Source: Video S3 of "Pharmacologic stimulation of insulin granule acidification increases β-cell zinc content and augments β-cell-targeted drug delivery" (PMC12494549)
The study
The authors look for drugs that change the zinc content of insulin-producing pancreatic β-cells, ask how such drugs act, and test whether zinc content affects delivery of a zinc-binding drug to these cells.

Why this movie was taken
It is the vehicle (DMSO) control of a live-imaging set; the companion movies show the compound GR-46611 alone or with bafilomycin A1, an inhibitor of the V-ATPase proton pump. Islets from Ins2-Cre; ROSA mT/mG mice were dispersed, plated and left to attach for 24 h. β-cells express mEGFP (green); non-β-cells carry mTomato, which the caption does not list as displayed here. Blue is TSQ, a membrane-permeable dye that fluoresces when it binds zinc. Dye and vehicle were added together and imaging began immediately, so there is no pre-dye period. Single panel, monitored over 4 h; the caption gives 1 frame per second (apparently playback) and 50 frames, but the file has 60, so the frame interval is uncertain. No scale bar or printed clock.

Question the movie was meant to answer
How does the TSQ zinc signal behave over time in islet cells given vehicle only, and in which cells?

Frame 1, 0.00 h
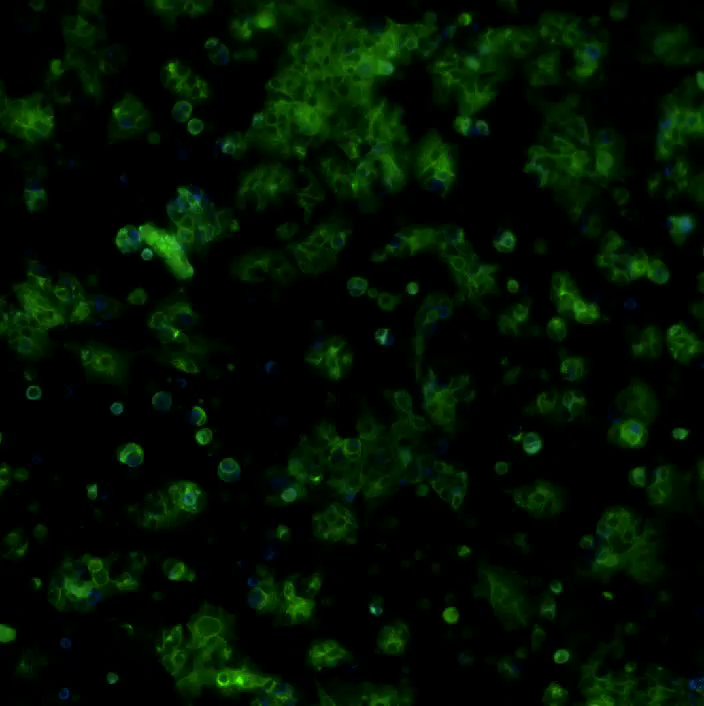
These are dispersed mouse islet cells a day after plating, and most of the visible ones are β-cells. Cre driven by the insulin promoter has switched them to membrane-targeted mEGFP, which outlines cells packed edge to edge in reattached clusters, while others remain single and rounded. From other work, β-cells are exceptionally zinc-rich: the transporter ZnT8 loads zinc into insulin granules, where it holds insulin in hexamers that crystallise, and V-ATPase acidifies the granule lumen, supplying the proton gradient thought to support zinc loading. TSQ crosses membranes and reports accessible zinc, including some bound to proteins, so its signal depends on both dye entry and zinc content. This vehicle control will show how that signal behaves without a drug.

At this moment the dye has only just been added, and TSQ is weak nearly everywhere. The clustered β-cells show mainly their mEGFP borders, with little zinc signal inside. The faint TSQ present is patchy, clearest in scattered rounded cells and in a few cells with little or no mEGFP, which could be non-β-cells, unrecombined β-cells or damaged cells. The low signal therefore probably reflects incomplete dye loading and cannot be read as a low zinc store.

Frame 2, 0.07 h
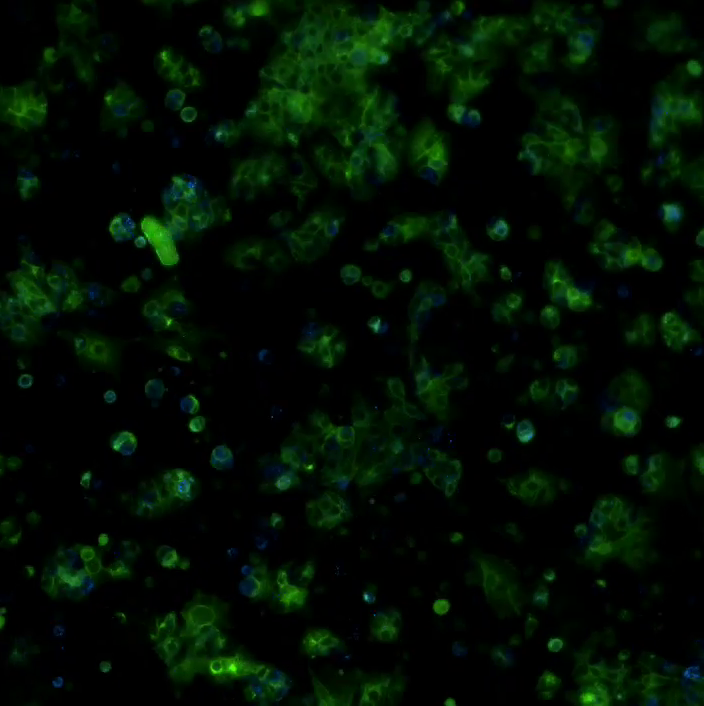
TSQ is starting to load: about four minutes after dye addition its zinc signal in the clustered cells has nearly doubled, though from a very low start and unevenly. The gain is clearest in cells that already showed some signal: rounded single cells, cells at cluster edges, and the small cluster beside the bright elongated mEGFP-positive body, where fine TSQ-bright specks now stand out inside cells. Specks like these would fit zinc held in insulin granules or other vesicles, but dye aggregates are also possible at this resolution. A slight focus change may contribute to part of the gain.

Most β-cells in the large clusters still show little more than their mEGFP borders. Exposed cells may simply meet the dye sooner than packed ones, or damaged membranes may admit it faster; real differences in zinc content cannot yet be separated from these. The attached β-cells keep their shapes and contacts. The exception is the elongated body, which has already shortened by almost a fifth and become smoother, as if it were losing its hold and starting to round up. It is filled with signal rather than outlined by it, so it may be a dying cell or a compact clump rather than a typical β-cell.

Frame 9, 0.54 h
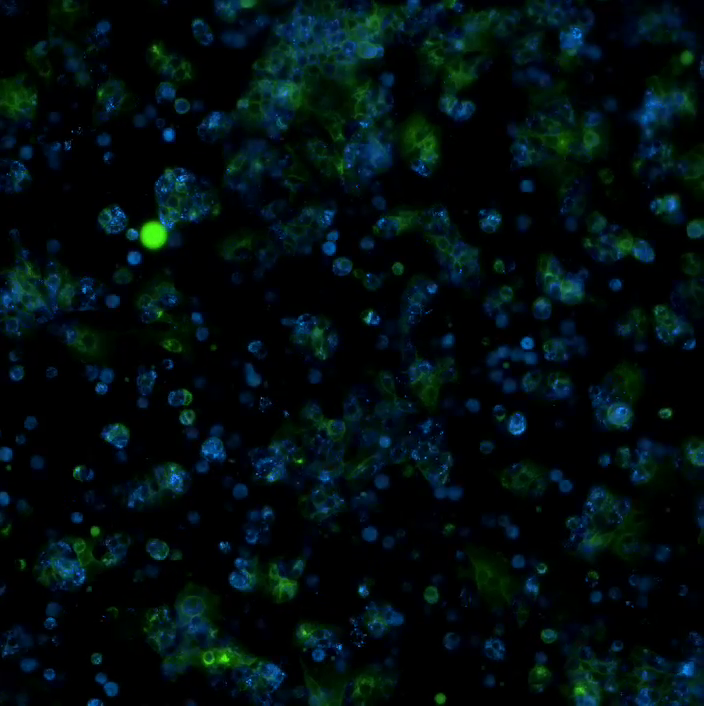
TSQ is now reaching most cells, and its zinc signal climbs continuously over this half hour, with no pause up to the last time point. Many packed β-cells that earlier showed only mEGFP borders now carry TSQ inside, so their initial darkness was at least partly slow dye loading. In many clusters the signal is punctate within mEGFP outlines, and specks brighten in the same cells over successive time points. That favours zinc-rich vesicles, probably insulin granules, over drifting dye aggregates.

A second population has emerged: many single round cells with little or no mEGFP and smooth, diffuse TSQ. From near darkness at 0.07 h they overtake the average clustered cell by about 0.34 h, as if dye reaches their zinc more easily. Several appear between consecutive time points in empty spaces, so some are probably loose cells settling after dye was added. They may be non-β-cells or dying cells whose zinc has become accessible to the dye, so TSQ alone does not identify β-cells.

The bright elongated mEGFP-positive body contracted into a sphere by 0.20 h and stayed round, with no obvious TSQ. Detachment or acute injury is likely if it is a cell; one body cannot implicate vehicle. mEGFP is already dimming, by nearly a third even in β-cell areas with little TSQ, probably through bleaching, while most clusters remain attached.

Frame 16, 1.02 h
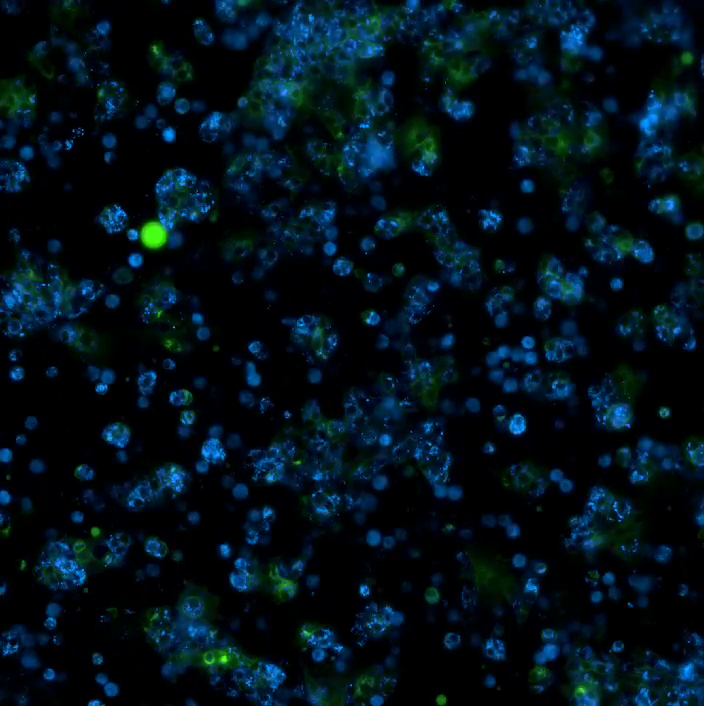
TSQ is still loading: its zinc signal climbs steadily from 0.54 to 1.02 h, rising by about two thirds in the clustered cells. Bright specks become more prominent around dark centres that are probably nuclei. The smooth, round single cells gain about 40%. In absolute terms they brighten as much as the clusters, but they started higher, so they are proportionally nearer their limit. Slow dye entry into a vesicular zinc pool, probably insulin granules, would explain the clusters' slower approach, although dye trapped in lysosomes or other vesicles could look similar. Vehicle alone therefore comes with a rising TSQ baseline, which need not mean that zinc content is rising.

mEGFP borders fade further in many clusters while those cells stay in place. Bleaching could explain this more readily than loss of β-cells. The rounded mEGFP-bright body stays spherical, and most clusters remain attached, with no sign of widespread damage.

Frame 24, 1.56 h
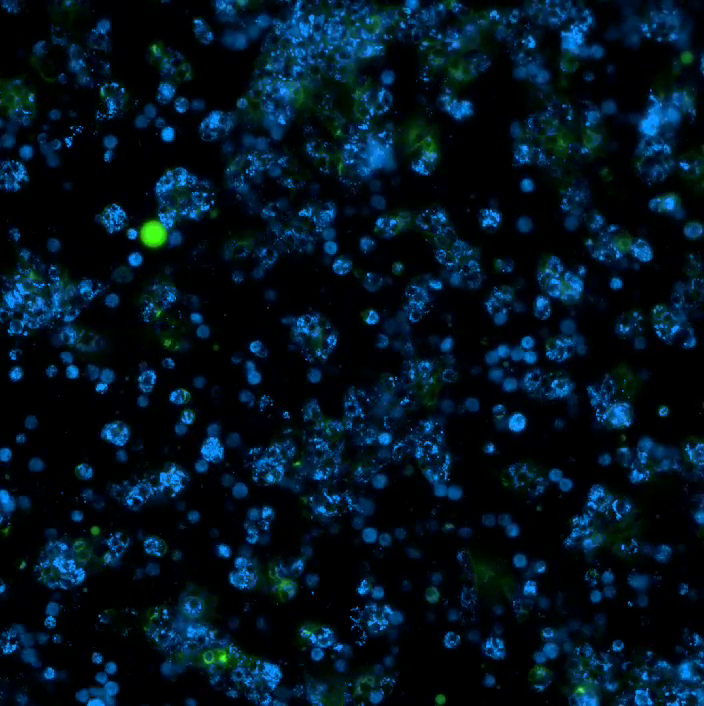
The clustered islet cells are still accumulating TSQ signal, gradually and without a sudden jump, gaining about 30% in this half hour, so the zinc-accessible pool had not equilibrated with the dye at one hour. The gain stays vesicular: specks brighten and crowd into near-continuous cytoplasmic patches around dark, probably nuclear, centres, including in cells still edged by mEGFP. That persistence supports a zinc store held in compartments, probably insulin granules, with no visible net loss to secretion or leakage into the cytosol. Continued dye entry is the simplest cause, though slow dye trapping or a real zinc increase remains possible.

The smooth, round cells still brighten too, but by a smaller proportion, about 18%, as expected if they began loading nearer their limit. A few appear in previously empty spots, probably as unattached cells drifting in.

mEGFP borders dim a little further while their clusters keep position and shape, again favouring bleaching or focus over β-cell loss. Vehicle causes no obvious widespread detachment.

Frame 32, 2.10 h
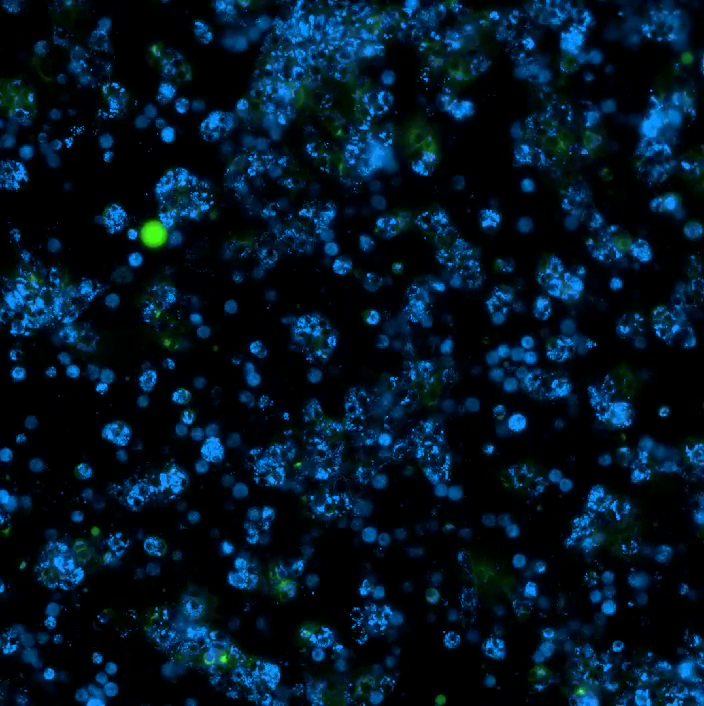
The clustered islet cells keep gaining TSQ signal past two hours, without a jump and by about another 14%, so vehicle alone has still not brought the vesicular zinc signal to a clear plateau. Specks brighten and more become visible, so bright areas fill more of the cytoplasm, while the probable nuclei stay dark. The fine speckled texture is kept, so more dye per vesicle explains this better than general clumping of vesicles; dye and zinc collecting in lysosomes is possible, and single granules are too small to resolve here. Nothing suggests that vesicles are emptying into the cytosol.

The smooth, round cells hold nearly steady, which argues against brighter illumination as the cause of the clusters' gain.

β-cell identity does not guarantee a strong signal: one spread, hazy mEGFP-positive area carries few specks, mainly along its edge. It may be a poorly granulated β-cell, or simply lie out of focus. The rounded mEGFP-bright body stays spherical, and clusters remain attached, with only a few loose round cells shifting.

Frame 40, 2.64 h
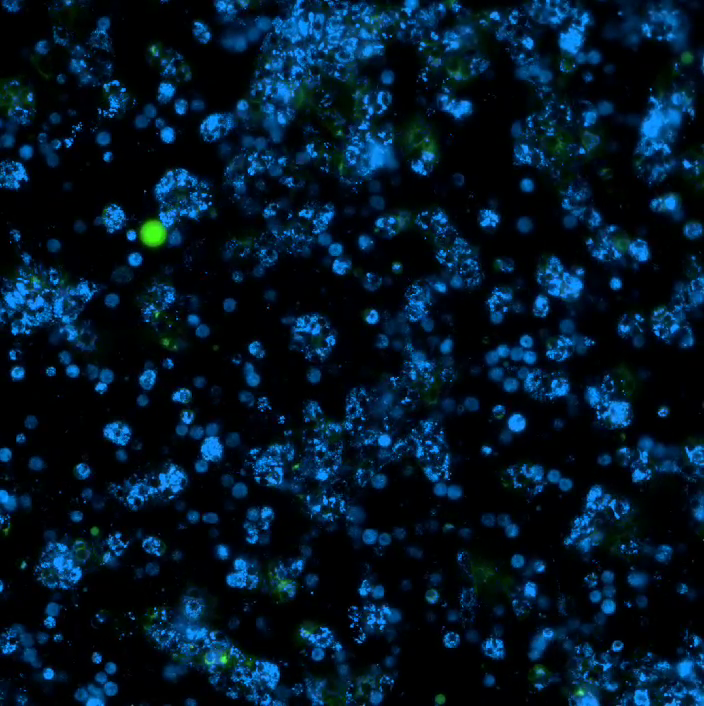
The clustered islet cells are still loading TSQ, by about 11% over this half hour, only a little less than in the half hour before. The rise is slowing, as expected if dye entry is approaching balance with the accessible zinc pool, but steady state has not been reached and continuing zinc accumulation is not excluded. The smooth, round cells gain only about 4%, so the two populations still differ.

Across most clusters the zinc signal keeps its fine specks, and bright areas widen as those specks brighten; display saturation in the brightest cells exaggerates this and may hide further gain. Local rearrangement does occur: in the cluster beside a hazy mEGFP-positive patch, scattered specks draw into a denser mass, perhaps because vesicles gather, cells pull together or dye builds up in lysosomes. The signal remains compartmental, with no visible spread into the cytosol or abrupt loss.

Most clusters keep their positions, so vehicle still produces no obvious widespread detachment. mEGFP remains faint at many borders, leaving β-cell identity uncertain for many TSQ-bright cells.

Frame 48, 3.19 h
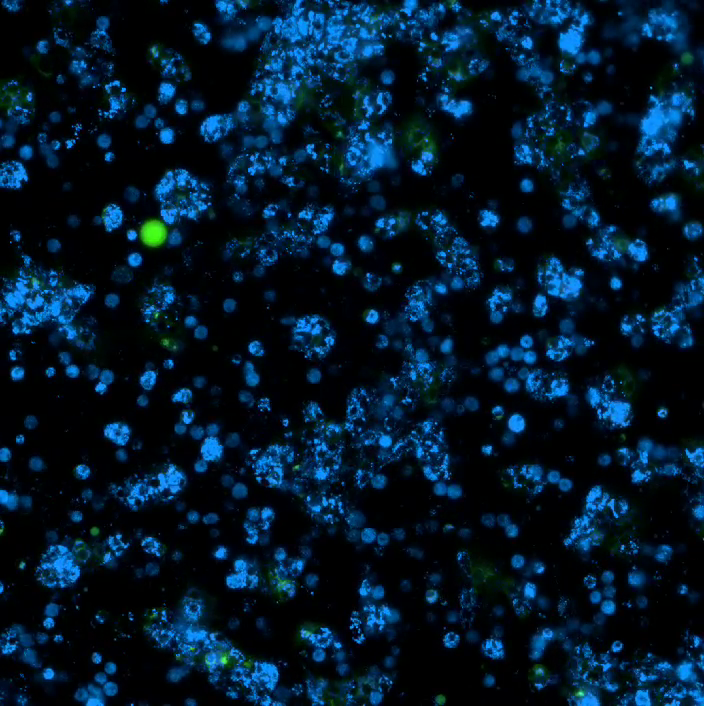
The islet cells approach a TSQ plateau: the gain falls to about 4% over this half hour and is now similar in clustered and smooth, round cells. This supports dye entry and the accessible zinc pool approaching balance under vehicle, although saturation in the brightest cells could hide a continuing rise. The signal stays in patches around dark, probably nuclear, centres, so the zinc-rich compartments show no visible collapse or leakage into the cytosol.

The clearest change is local: the cluster beside the ring-shaped mEGFP-outlined cells becomes slightly rounder and more evenly filled with TSQ, and it occupies about 5% less area by 3.19 h. The large cluster at the field's edge also begins to draw in, from about 2.8 h. Their cells may be pulling together, as dispersed islet cells do when they reaggregate through cadherin contacts; this stacks vesicles, so most of the local brightening needs no new zinc, though a local focus change could contribute.

The mEGFP-bright sphere stays round, and most clusters stay attached.

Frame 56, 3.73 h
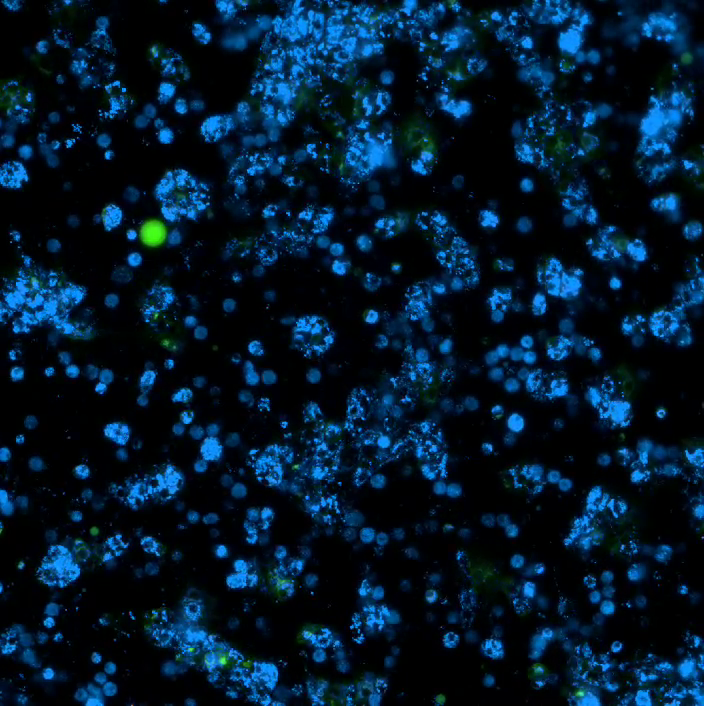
The islet cells are at a near-plateau: clustered cells gain only about 2% over this half hour and smooth, round cells about 1%. Under vehicle, the earlier long climb has therefore given way to a nearly steady signal, as expected if dye entry has come close to balance with accessible zinc, although the brightest cells may be saturated. The clustered cells keep their zinc-rich patches around dark, probably nuclear, centres, and the fine specks begin to merge slightly. Any exchange of granules through secretion and renewal is too small or too balanced to show here.

What still changes is cell arrangement. The large cluster at the field's edge draws in its protruding corner, and a thin, spread cell beside it flattens against it, so the cluster covers about 6% less area and looks denser. Continued cell-cell adhesion and cytoskeletal tension probably drive this, so local brightening there need not mean more zinc. Loose cells still arrive: by 3.53 h a smooth, round cell comes to rest beside a touching pair, which stays together. Smooth cells show no clear dark nucleus, which fits diffuse staining of damaged cells but does not prove it. The mEGFP-bright sphere stays round.

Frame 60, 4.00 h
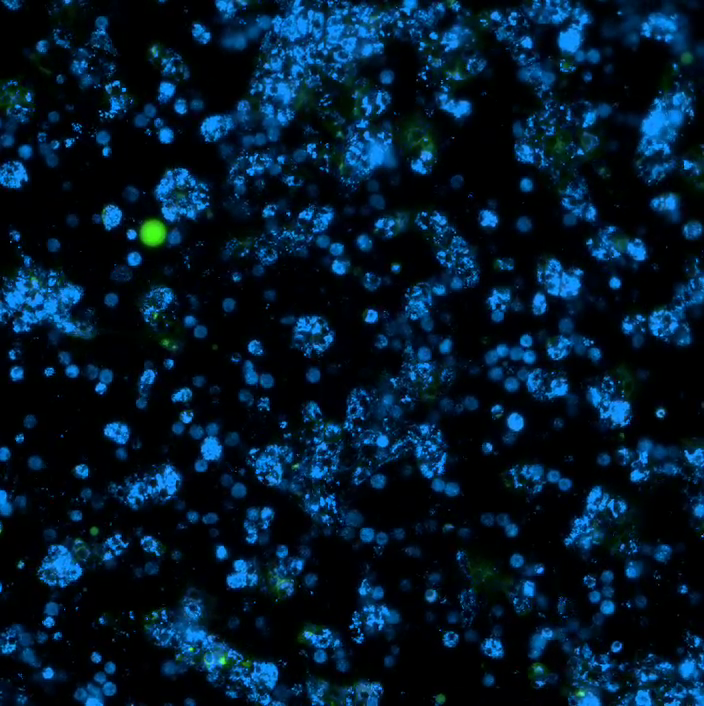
The islet cells end the four hours at the TSQ plateau, with no consistent gain or loss over this last quarter hour. Clustered cells keep bright patches around dark, probably nuclear, centres, so zinc-rich compartments, most likely insulin granules, remain intact under vehicle; a slight softening across the field in the last few time points looks like focus, not vesicle loss. The cluster beside the field's edge shifts its margin marginally, and the mEGFP-bright sphere is unchanged.

Overall, vehicle gives a slow, mainly vesicular rise that levels off, best explained by dye loading. The companion movies should be judged against this course, though saturation could hide late gains. With mEGFP now faint at most borders, the strong vesicular signal can be assigned securely to β-cells only in part.

The smooth, round cells need not be damaged: their small size, well below that of a rounded β-cell, and lack of a visible nucleus would also fit leftover red blood cells, whose carbonic anhydrase contains zinc.

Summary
Β-cells concentrate zinc in acidic insulin granules, using the Zn2+/H+ antiporter ZnT8 [PMC7428307] and a proton gradient set up by the V-ATPase (known from other work). TSQ must enter cells and bind accessible zinc to fluoresce. At 0.00 h, packed β-cells showed mainly mEGFP borders and little TSQ. By 0.54 h most cells carried TSQ: clustered cells as specks within mEGFP outlines, at about a third of their final signal, and many small round cells as a smooth, diffuse signal, already at about half of theirs. The rise was continuous and gradually slowing: clustered cells reached about 84% of their final signal at 2.10 h, 94% at 2.64 h and 97% at 3.19 h, and were nearly flat to 4.00 h, though display saturation may hide late gains. Bright patches widened around dark, probably nuclear, centres as specks brightened, with no visible collapse of the compartments. From about 2.8 h a few clusters contracted. Slow dye loading of a vesicular zinc pool, probably insulin granules, is the simplest explanation. mEGFP faded from the first half hour, probably by bleaching, while clusters largely stayed attached. About every sixth stored frame repeats the one before, leaving about 50 distinct frames, as captioned, roughly 5 min apart if the span is 4 h.

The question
With vehicle only, the TSQ zinc signal rises gradually for about three hours and then levels off, without an abrupt loss or pause. This movie answers the time course fairly clearly: compare 0.00, 0.54 and 2.10 h for the rise, and 3.19 with 4.00 h for the plateau. Another vehicle movie of the paper (Video S6) follows nearly the same course. So does the GR-46611 movie (Video S4) in shape, so a rise by itself is not a drug effect. It answers "which cells" only partly. At 0.54 h, TSQ specks lie inside many mEGFP-outlined β-cells, but smooth TSQ also fills round cells with little or no mEGFP, and some mEGFP-positive cells have little TSQ. Later, faint mEGFP and missing mTomato prevent secure assignment. Without a pre-dye period or calibration, the rise cannot be read as increased zinc content, and drug effects need a comparison of calibrated size across movies.

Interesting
First, clustered cells and smooth round cells load differently: the smooth cells load faster and are nearly flat from about 1.6 to 2.1 h (a 2% gain), while the vesicular signal of the clusters gains another 14%. Two zinc pools are likely (fairly confident). Several smooth cells arrive from suspension, many in the first half hour. They could be red blood cells, dying cells or non-β-cells (unsure); TER119, a viability dye and mTomato would separate these, and the chelator TPEN would test zinc dependence.

Second, some mEGFP-positive β-cells carry little TSQ, such as the spread, hazy cell at 2.10 h. They may be poorly granulated or dedifferentiated (low confidence; focus and thickness also matter). Confocal stacks followed by insulin, ZnT8 and ALDH1A3 staining of the same cells would test this.

Third, clusters contract late: the one at the field's edge loses about a tenth of its area between 2.8 and 4.00 h, which makes it brighter with little change in total signal (fairly sure of the change; saturation limits the total). Cell-cell adhesion and cytoskeletal tension are likely causes. E-cadherin blocking or a myosin inhibitor would test this, and area-integrated TSQ would keep it from being read as zinc gain.

Fourth, the mEGFP-bright elongated body becomes a sphere within 0.20 h, and similar bodies do so just as early in Videos S4 and S6. Handling at the start, rather than GR-46611, is the likely trigger (fairly confident); whether they are injured cells, clumps or debris is unknown, and a membrane dye with a nuclear stain would tell.

